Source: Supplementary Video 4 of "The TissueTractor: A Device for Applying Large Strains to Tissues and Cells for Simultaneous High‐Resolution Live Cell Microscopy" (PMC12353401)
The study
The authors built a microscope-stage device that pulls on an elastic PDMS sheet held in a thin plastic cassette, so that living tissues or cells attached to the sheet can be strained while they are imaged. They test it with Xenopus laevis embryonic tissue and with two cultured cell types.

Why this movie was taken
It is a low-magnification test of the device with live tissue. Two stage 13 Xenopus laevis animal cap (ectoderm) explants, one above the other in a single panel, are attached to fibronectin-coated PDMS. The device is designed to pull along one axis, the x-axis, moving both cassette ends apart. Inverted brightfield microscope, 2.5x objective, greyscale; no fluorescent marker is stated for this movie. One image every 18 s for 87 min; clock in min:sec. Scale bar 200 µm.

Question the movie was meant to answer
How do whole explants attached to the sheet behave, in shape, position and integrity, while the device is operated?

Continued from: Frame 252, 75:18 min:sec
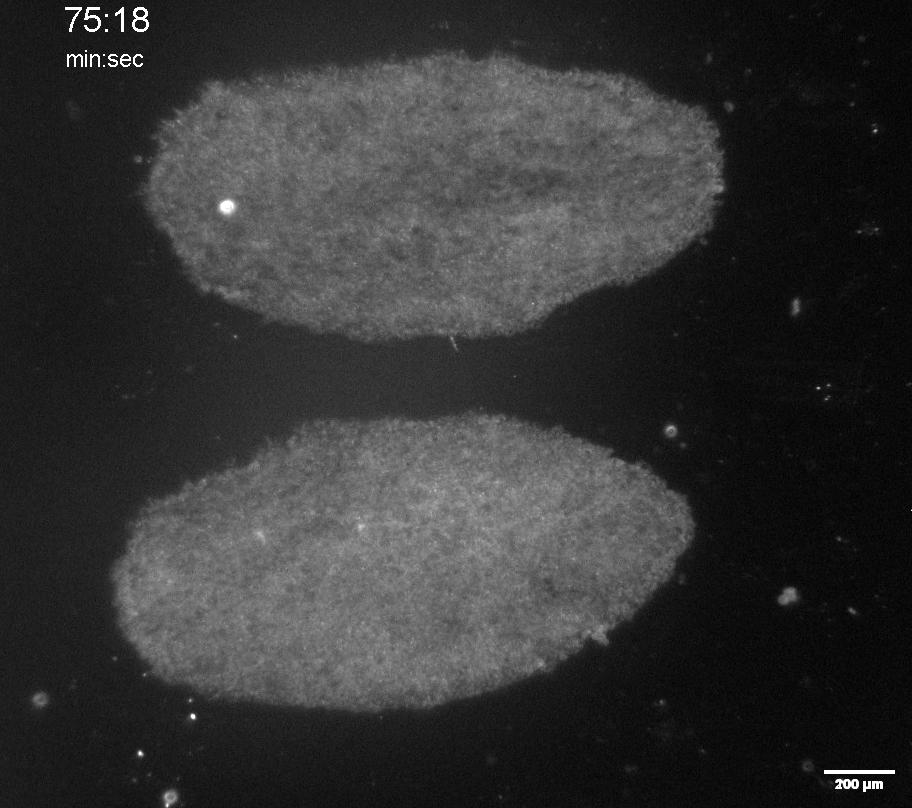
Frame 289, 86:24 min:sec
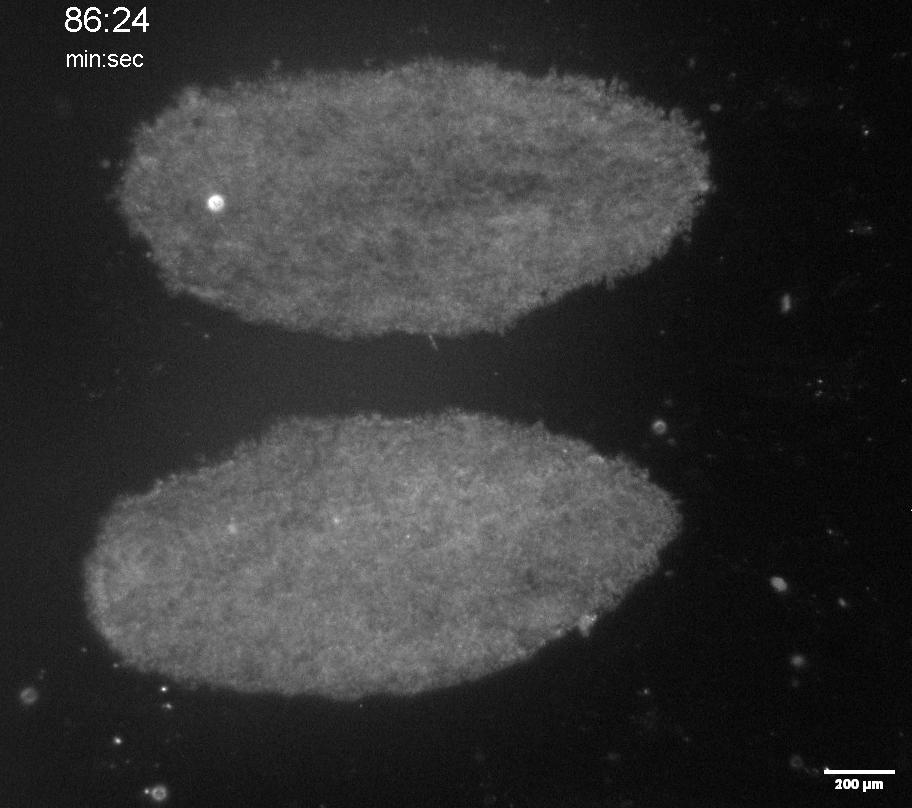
Both explants are nearing a plateau, lengthening by only about 2% in 11 minutes, or under 0.2% per minute. They end about 1.66 mm long, 80-90% beyond their starting length. Specks fixed to the sheet separate by 3-4%, while patches inside the tissue separate by only 1-2%, so the cells still move with the sheet but take up about half its stretch. After about 30 µm of shared drift is subtracted, the near margins advance about 40-45 µm and the far ones shift only about 10-15 µm the same way.

The tissue narrows by about 3-4% inside, slightly more than the sheet, and its area falls by 1-2%. Thinning has therefore stopped and may be starting to reverse, as expected if cells contract or relax against the held strain.

The upper explant's margin frays into cell-sized projections, especially at its far corner. Edge cells are probably losing contacts, staying attached to the sheet or extending protrusions; a slight focus change may exaggerate this. Neither interior tears.

The loose clump elongates, and at about 81 minutes a rounded body separates from its stretched end. The clump is left about one third smaller, so this is probably one of its cells breaking free. The body moves off along the gap at an average of about 35 µm/min, too fast for crawling, so the medium probably carries it.

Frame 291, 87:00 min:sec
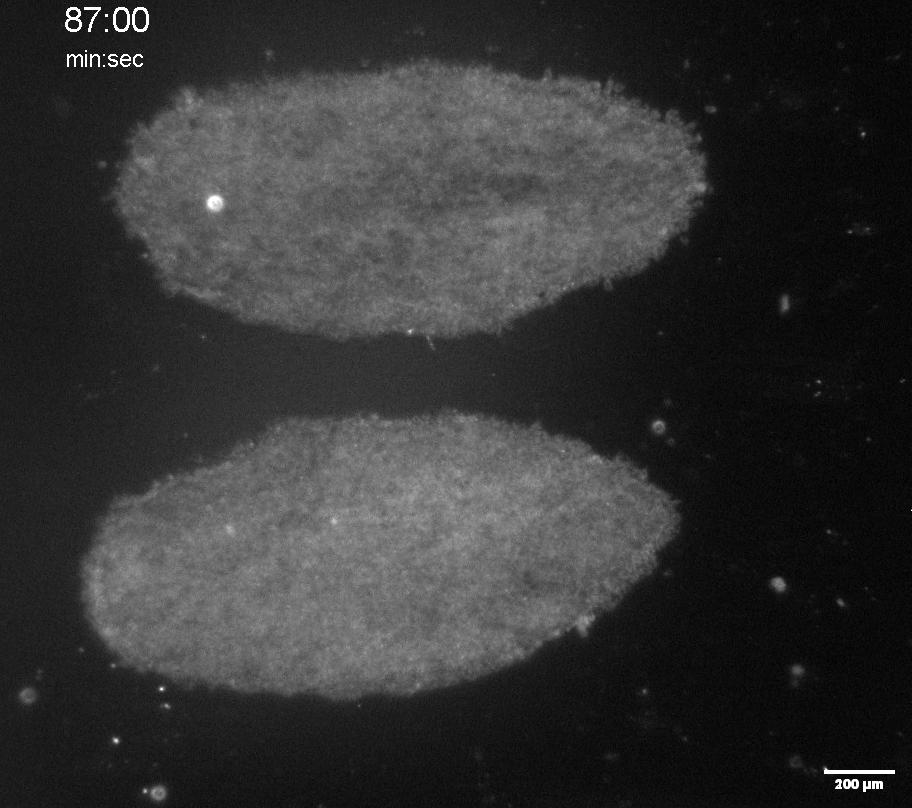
The explants hold their stretched shape over these last 36 seconds. Neither changes measurably in length or width, and at the recent rate of under 0.2% per minute any further stretch would be too small to see. The whole tissue shifts by only a few micrometres, part of it shared drift, so this short interval says little new about adhesion. No tear enters either interior, and the frayed edge cells keep their places.

The loose clump draws from an elongated into a rounder shape, again suiting changing contacts or blebs. The rounded body keeps moving away along the gap at nearly 50 µm/min, supporting transport by the medium.

The explants thus end 80-90% longer with cohesion intact, on a sheet that has itself roughly doubled in length. The movie never releases the load, so it cannot show how much of the tissue's strain is stored elastically. In other stretched Xenopus animal caps held at fixed strain, cell elongation faded almost completely within 90 minutes (PMC6381790), so some relaxation by cortical remodelling or rearrangement is likely here too.

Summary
Each explant is a cohesive, viscoelastic ectoderm. Its basal cells probably grip fibronectin through integrins while cadherin junctions and actomyosin share load, as known from other work. Pulling the sheet therefore stretched the tissue from below.

From 00:00 to 22:30 both explants lengthened nearly 20%, at up to about 1.3% per minute, with little narrowing. The rate peaked near 1.6% per minute by 30:18, and stretch reached about 40% by 35:42 and 70-75% by 64:12. It then tapered to a near-plateau of 80-90% (about 1.66 mm) by 87:00. Shear along the gap also built up, mainly from about 11 to 36 minutes.

Until about 36 minutes, attached specks and interior tissue patches separated almost equally, which points to passive stretch rather than active spreading. Later the sheet went on to roughly double in length, so the tissue lagged it. The explants ended just over 20% narrower, somewhat more than the sheet. Their area rose by 40-45%, mostly before 64 minutes, then fell slightly, so the layers probably thinned and then stopped thinning. Both interiors stayed intact; an edge cell probably separated near 20 minutes, and wider margin fraying came late.

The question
The movie answers clearly at whole-explant scale, but only partly for mechanism. The nearly round explants (00:00) become ellipses elongated along the pull and slightly tilted by shear (35:42, 64:12), and keep that shape at 87:00. Their margins and interiors travel with nearby sheet specks, including the shear. They do not visibly peel or tear, and the upper explant's notch flattens instead of propagating; loss of single edge cells and edge fraying are the only damage suggested.

Coupling to the sheet is close but not complete: the upper explant begins to lag by 42:54, and by 75:18 both lag clearly, inside as well as at the margins. Slip, adhesion turnover, contraction and relaxation cannot be told apart. Cells and basal adhesions are unresolved here, although the study's confocal movie of another explant shows cells elongating along the pull with no open gaps at their junctions. The cassette edges leave the field, and there is no release or unstretched control, so elastic strain cannot be separated from remodelling.

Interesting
1. Both explants gain 40-45% area without tearing, yet the sheet beneath gains roughly 60-70%. The tissue's later shortfall along the pull and extra narrowing across it suggest that cells draw in against the sheet. Confidence is moderate, because sheet strain is uneven and read from few specks. In similar caps on PDMS, apical cells elongated about 20% under a 35% sheet stretch, and that elongation faded within 90 minutes (PMC6381790). Confocal stacks with beads on the sheet, with and without myosin inhibition, would separate slip from contraction and show whether cells flatten or intercalate.

2. Marginal cells fray mainly after 53 minutes, when stretching is already slowing and the tissue begins to lag the sheet. Edge cells may stay on the sheet as the tissue draws in, lose cadherin contacts under sustained strain, or extend protrusions and blebs. Confidence is moderate to low, because focus also changes. Time-matched unstretched explants, held strains and labelled C-cadherin would distinguish these.

3. The loose clump repeatedly separates into lobes and compacts, at times about five minutes apart, until at about 81 minutes a rounded body leaves it and the clump shrinks by about a third. This suits a cluster of a few loose cells that remake contacts, or form large blebs, and finally lose a member; the reversals argue against division. The shape changes and the loss are clear, but the clump's identity is uncertain. Higher-magnification imaging of membrane and nuclear labels would test this.

